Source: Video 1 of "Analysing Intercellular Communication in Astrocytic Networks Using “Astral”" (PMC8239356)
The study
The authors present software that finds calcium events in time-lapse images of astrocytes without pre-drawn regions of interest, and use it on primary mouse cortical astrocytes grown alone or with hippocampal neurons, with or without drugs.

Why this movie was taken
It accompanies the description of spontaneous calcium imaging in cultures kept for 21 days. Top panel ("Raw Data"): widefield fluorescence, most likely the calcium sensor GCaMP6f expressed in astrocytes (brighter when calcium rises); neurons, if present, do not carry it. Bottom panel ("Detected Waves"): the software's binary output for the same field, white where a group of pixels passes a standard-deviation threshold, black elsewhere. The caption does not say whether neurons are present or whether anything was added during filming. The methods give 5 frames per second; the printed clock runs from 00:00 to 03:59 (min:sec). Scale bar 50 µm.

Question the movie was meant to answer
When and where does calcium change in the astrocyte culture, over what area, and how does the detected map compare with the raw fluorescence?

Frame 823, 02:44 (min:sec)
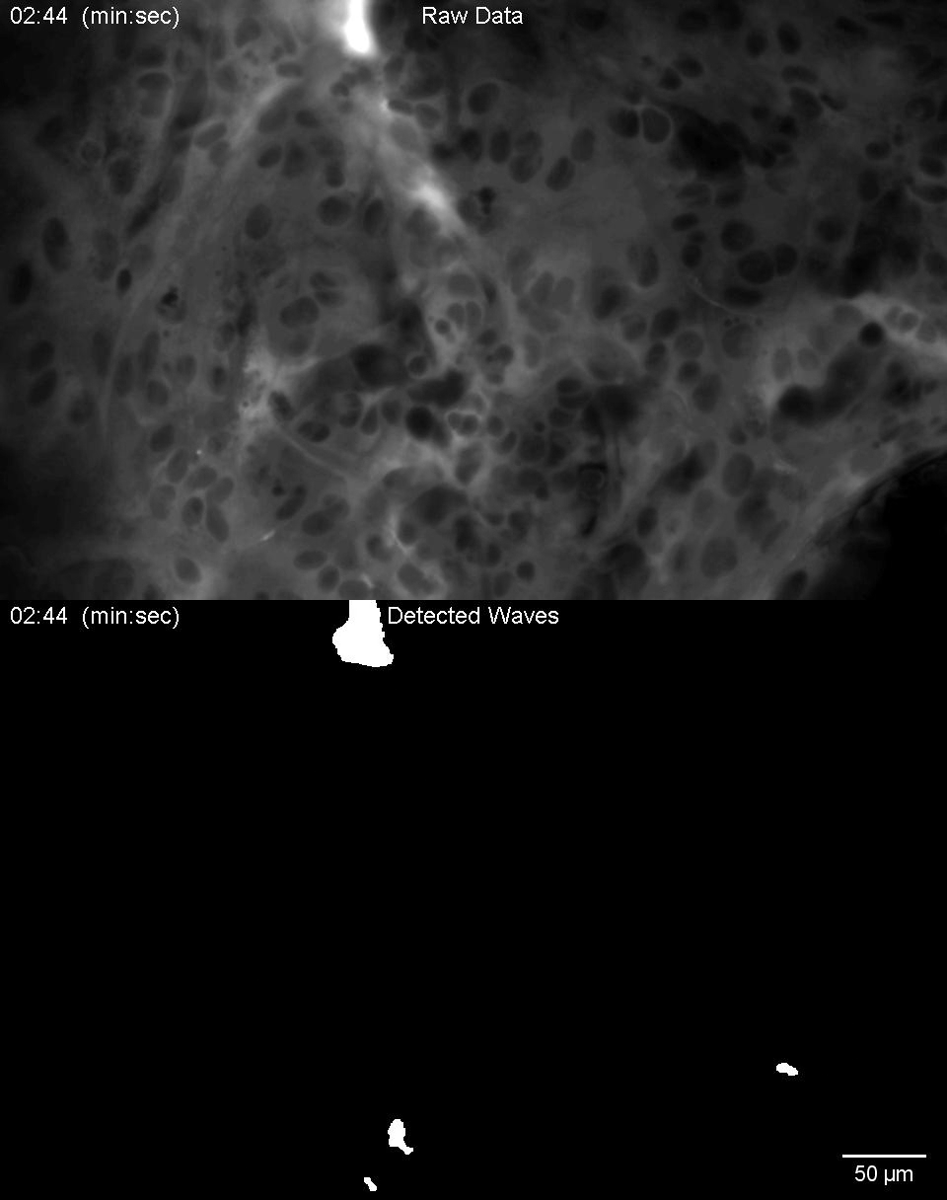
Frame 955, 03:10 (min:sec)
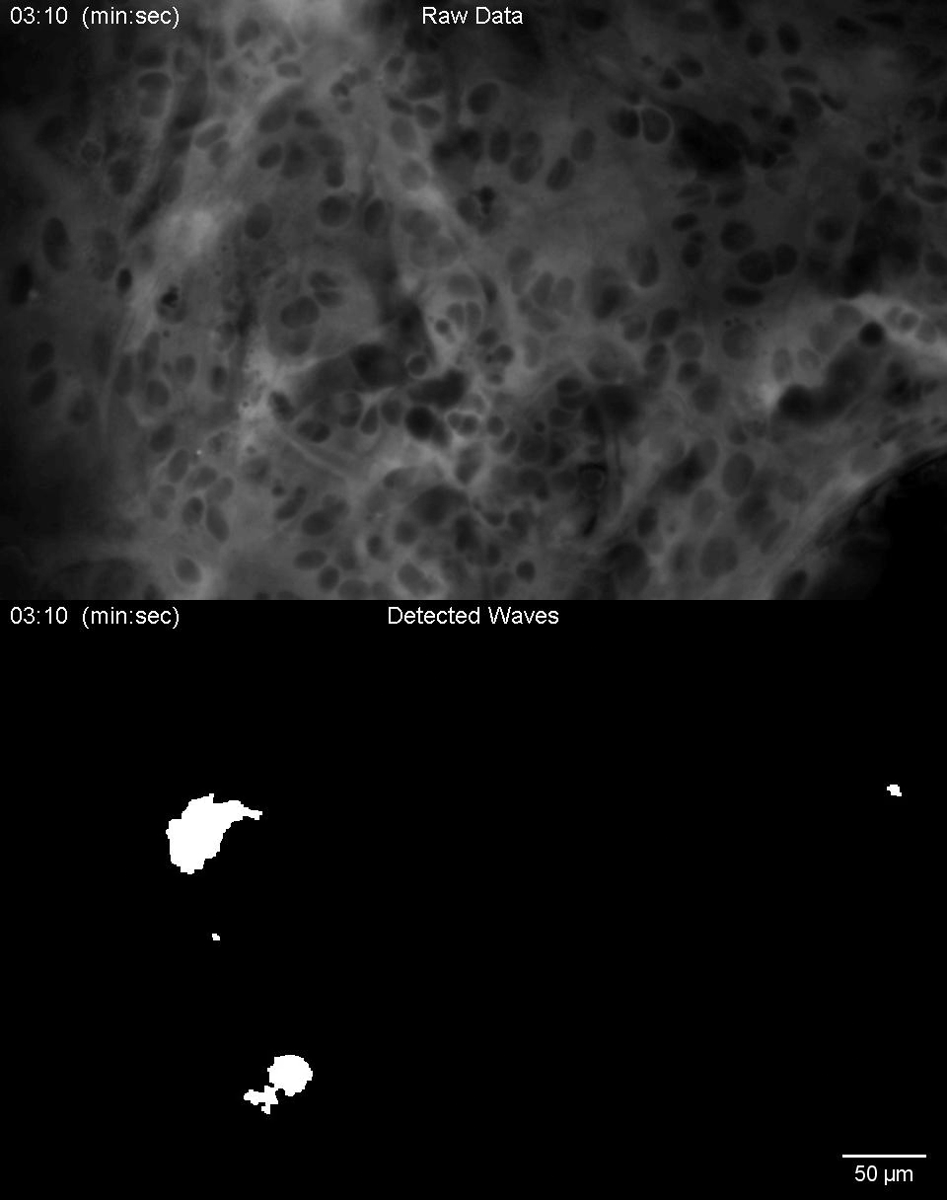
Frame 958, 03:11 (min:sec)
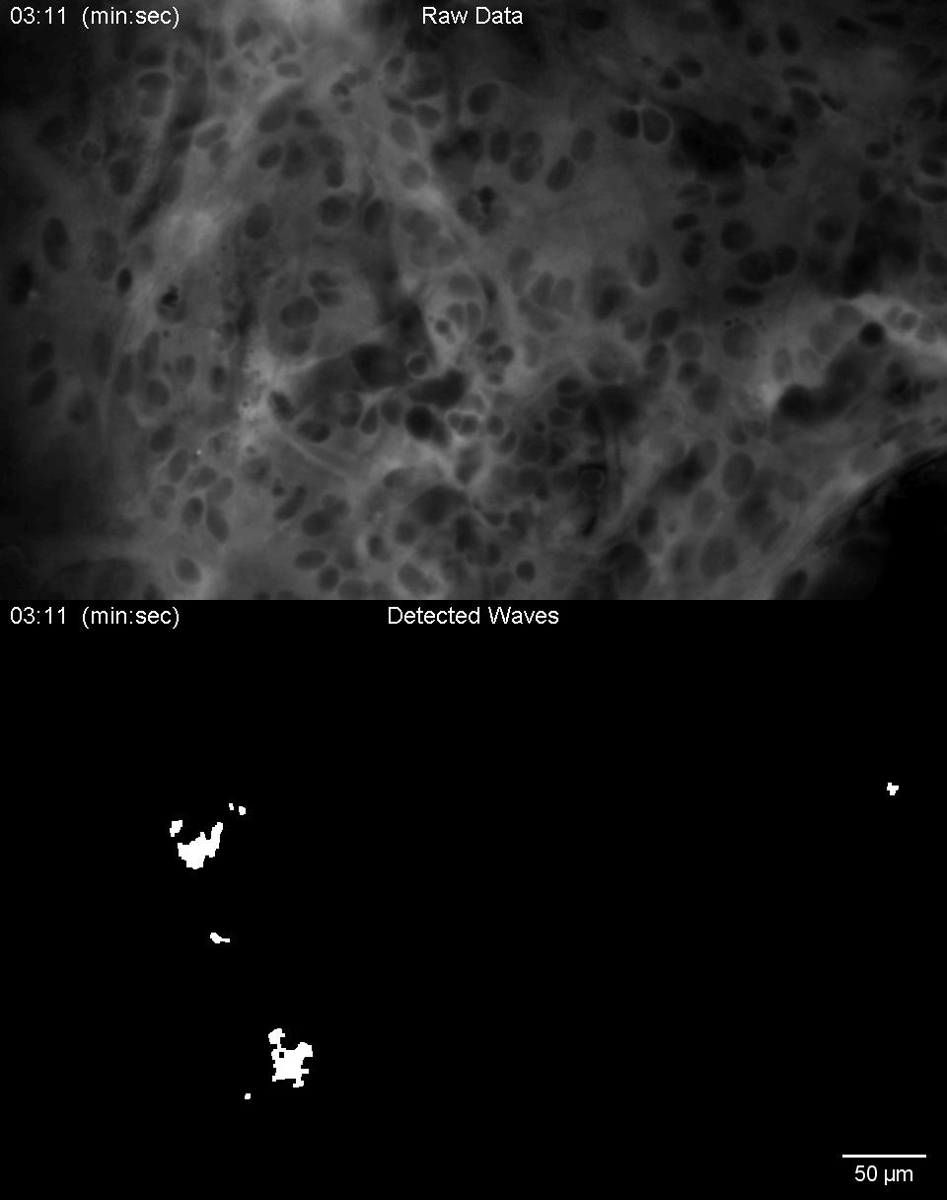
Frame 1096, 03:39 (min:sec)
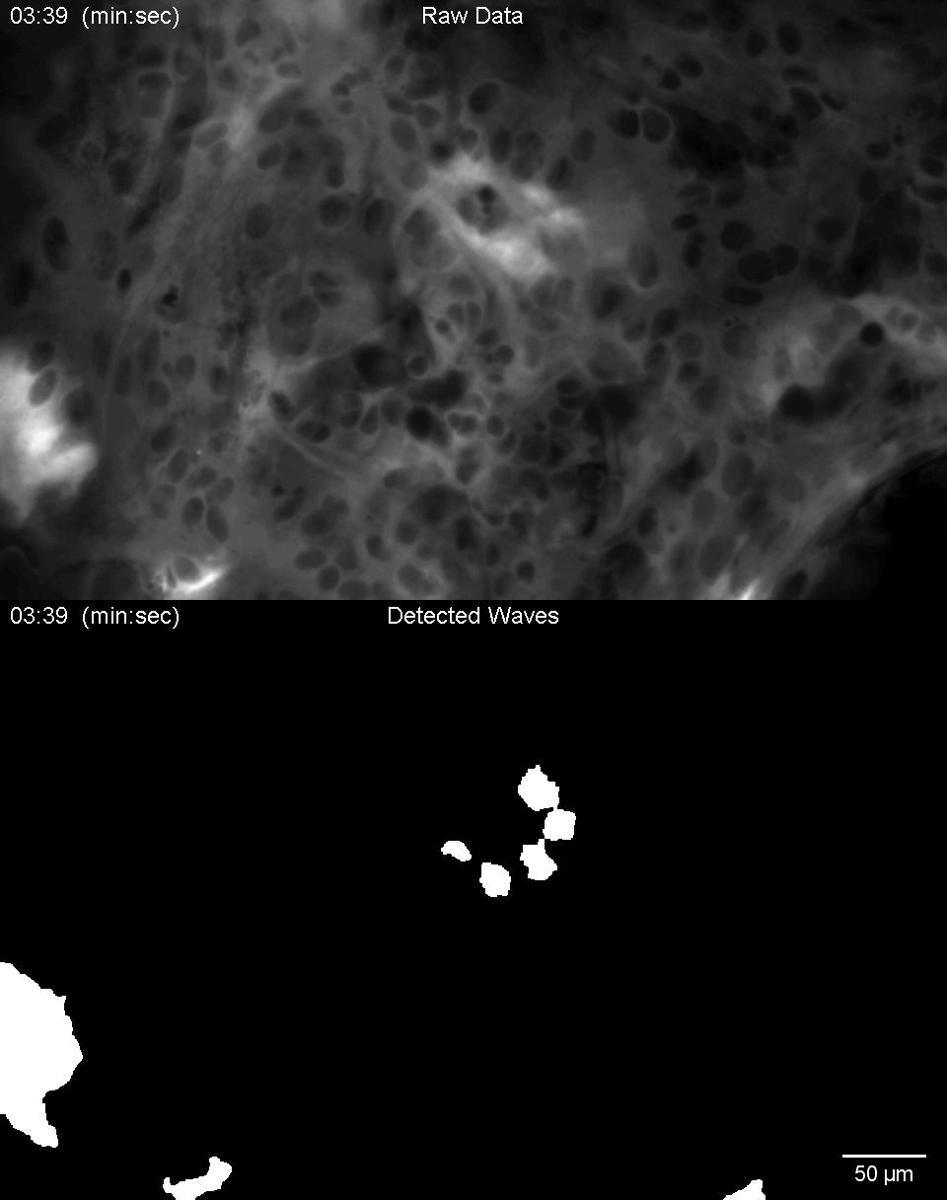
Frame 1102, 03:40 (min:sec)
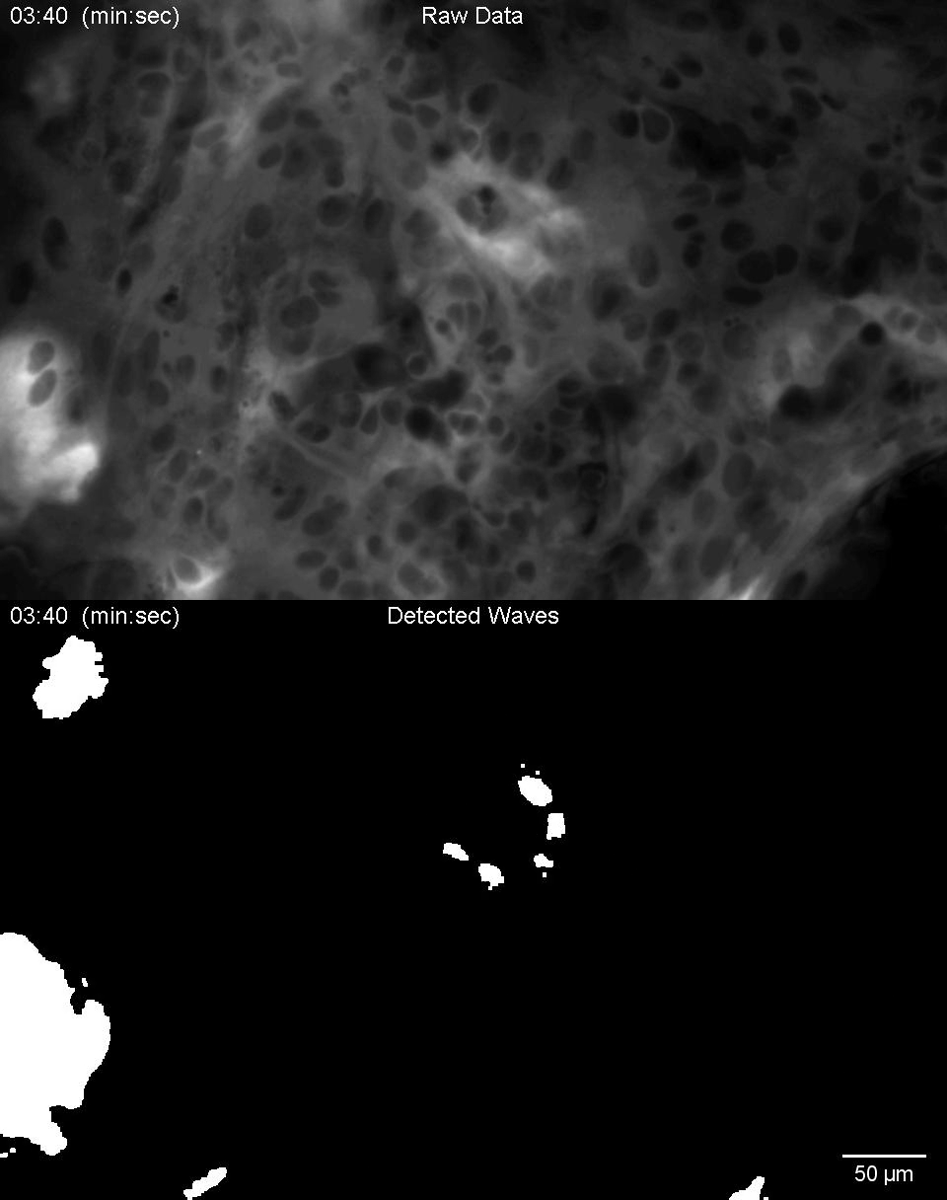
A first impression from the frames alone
Widely separated astrocyte sites become active in clusters only seconds apart, with no wave between them. Seen: around 156-158 s a lower-edge site, the band and an upper-edge spot activate, and frame 787 also shows a lower-right patch tens of micrometres long that the notes missed. Around 217-219 s the left margin and two lower-edge sites flare while cytoplasm around the central nuclei is refilling. The sites are up to hundreds of micrometres apart with quiet cytoplasm between. Known: IP3 or ATP relay at tens of µm/s cannot cover such distances in about 2 s. Inference: unseen neuronal firing, a bath-wide transmitter change, or input from outside the field could align the onsets. Chance remains the main rival because many sites are active in this period.

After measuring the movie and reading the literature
Seemingly synchronous distant astrocyte flares match chance timing
Far-apart patches of one cultured astrocyte sheet sometimes light up within seconds of each other, but with so many patches active this happens about as often as chance predicts, and one supposed member of the first group lights up later, near the end of a visible spread.

Cultured astrocytes fire spontaneous calcium events, some spreading to neighbours and some staying put. The first reader saw distant patches light up within seconds, near 156-158 s and 215-219 s, and asked whether something unseen drives them together. Neuron-free or TTX movies, needed to test that cause, are not supplied; the test of synchrony itself was negative.

The flares are real (dF/F 0.4-6.8), but the groups are looser than described. In the first, three of four named sites start between 154.8 and 156.0 s; the upper edge starts at 160.0 s, beyond activity spreading from the band at about 17 µm/s with a weak final stretch. The lower-edge site was already flaring repeatedly. In the second, five sites start between 214.0 and 217.6 s, with quiet cytoplasm along the two lines examined.

Do such coincidences exceed chance? In this one movie, none of 12 corrected detector settings gave p<0.05 (lowest 0.081). At the reference setting, 88 distant pairs fell within 2 s against 82.1 expected, and 21 starts were followed by groups of at least three distant sites against 19.0.

Some measurements point the other way. The busiest 2 s window holds seven onsets (p=0.07). One permissive uncorrected setting stays positive (p=0.024). Earlier, less careful nulls gave low values, and a block-shift test gave p=0.014 beyond 100 µm but 0.16 beyond 200 µm. Planted groups were found in 98% of trials when there were five, but 28% for two groups of four. Repeated synchrony is therefore unlikely; one or two true groups cannot be excluded.

Onsets in the claimed windows touch the frame edge unusually often (7 of 13 against 23 of 96 overall, chosen after the fact). Waves entering from outside would fit, but are unseen.

A separate artefact matters for reuse. The 'Raw Data' panel keeps an almost constant mean, so quiet cytoplasm dims by up to 19% during large events and then recovers (correlation -0.98). Field-wide refilling is not biology; focal flares are. The paper describes frame-mean matching only as an extension.

The paper calls the movie 'network-wide' but tests close neighbours only. TTX changed neither incidence nor speed, though effects within seconds were not excluded. Correlated distant cells are already published (PMC9609249). Verdict: coincidence in a busy field, about 80% likely; mechanism untested.

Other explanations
1. Waves entering from outside the frame (about 12%, mainly cluster B). For: edge contacts are over-represented in the claimed windows (7 of 13 vs 23 of 96, p=0.012, post hoc); the left-margin flare starts at the frame edge; two lower-edge sites about 58 µm apart start 1.2 s apart (computed), about 50 µm/s. Against: the space outside the frame is unseen; without edge events there is still no excess to explain.
2. Common fast input, neuronal firing or bath transmitter (about 5%). For: the paper shows neuronal bursts in co-cultures. Against: no excess within 0.8 s; the caption does not say this dish holds neurons; TTX left incidence and speed unchanged, although the authors say they cannot exclude effects on a scale of a few seconds. Untested here.
3. Frame-mean normalisation: shown. It dims and refills the whole field and changes some test results, but cannot make focal flares of dF/F 0.4-6.8.
4. Faint fast wave joining the sites: not seen along the two cluster B lines; a spread is seen from band towards the upper edge, weak near the end.

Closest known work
Nearest: PMC9609249 (opened, passages): mouse primary cortical neuron-glia cultures; Figure 7 text reports high calcium correlation between cells with and without direct soma contact, altered by Cx43 block. Same: correlated distant cells in culture. Differs: whole-trace correlation, not onset groups. Nothing is left as new, since the onset grouping here is not above chance.
PMC8239356 (source, opened): same movie, local neighbours only.
PMC3342170 (opened, passages): human NT2 co-cultures with rhythmic astrocyte oscillations; no distant-onset test in the passages read.
PMC5519671 (opened, passages): astrocyte network synchronised with neuronal UP states in rat cortex; in vivo.
PMC9247335 (opened, passages): calcium-wave avalanches in hNT astrocyte cultures; size and duration statistics.
PMC5640625 (not opened; abstract only): evoked waves via gap junctions and ATP.

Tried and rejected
Threshold-crossing onsets on uncorrected dF/F: isolated low p for the busiest window, not stable across thresholds. Uniform-time null: pair p down to <0.001, rejected because activity rises through the movie. Ungridded jitter: pair p down to 0.002 uncorrected and 0.0125 corrected; it understates chance coincidences at 0.4 s sampling, and the gridded rerun of all 12 settings removed this. Per-tile circular shift: strongly positive, but tiles of one wave move together and the null breaks them; block shift remained positive at >100 µm (p=0.014) but not >200 µm (p=0.16). Near-pair positive control uninformative because adjoining events fuse; planted groups used instead. Literature search on normalisation artefacts found nothing relevant.

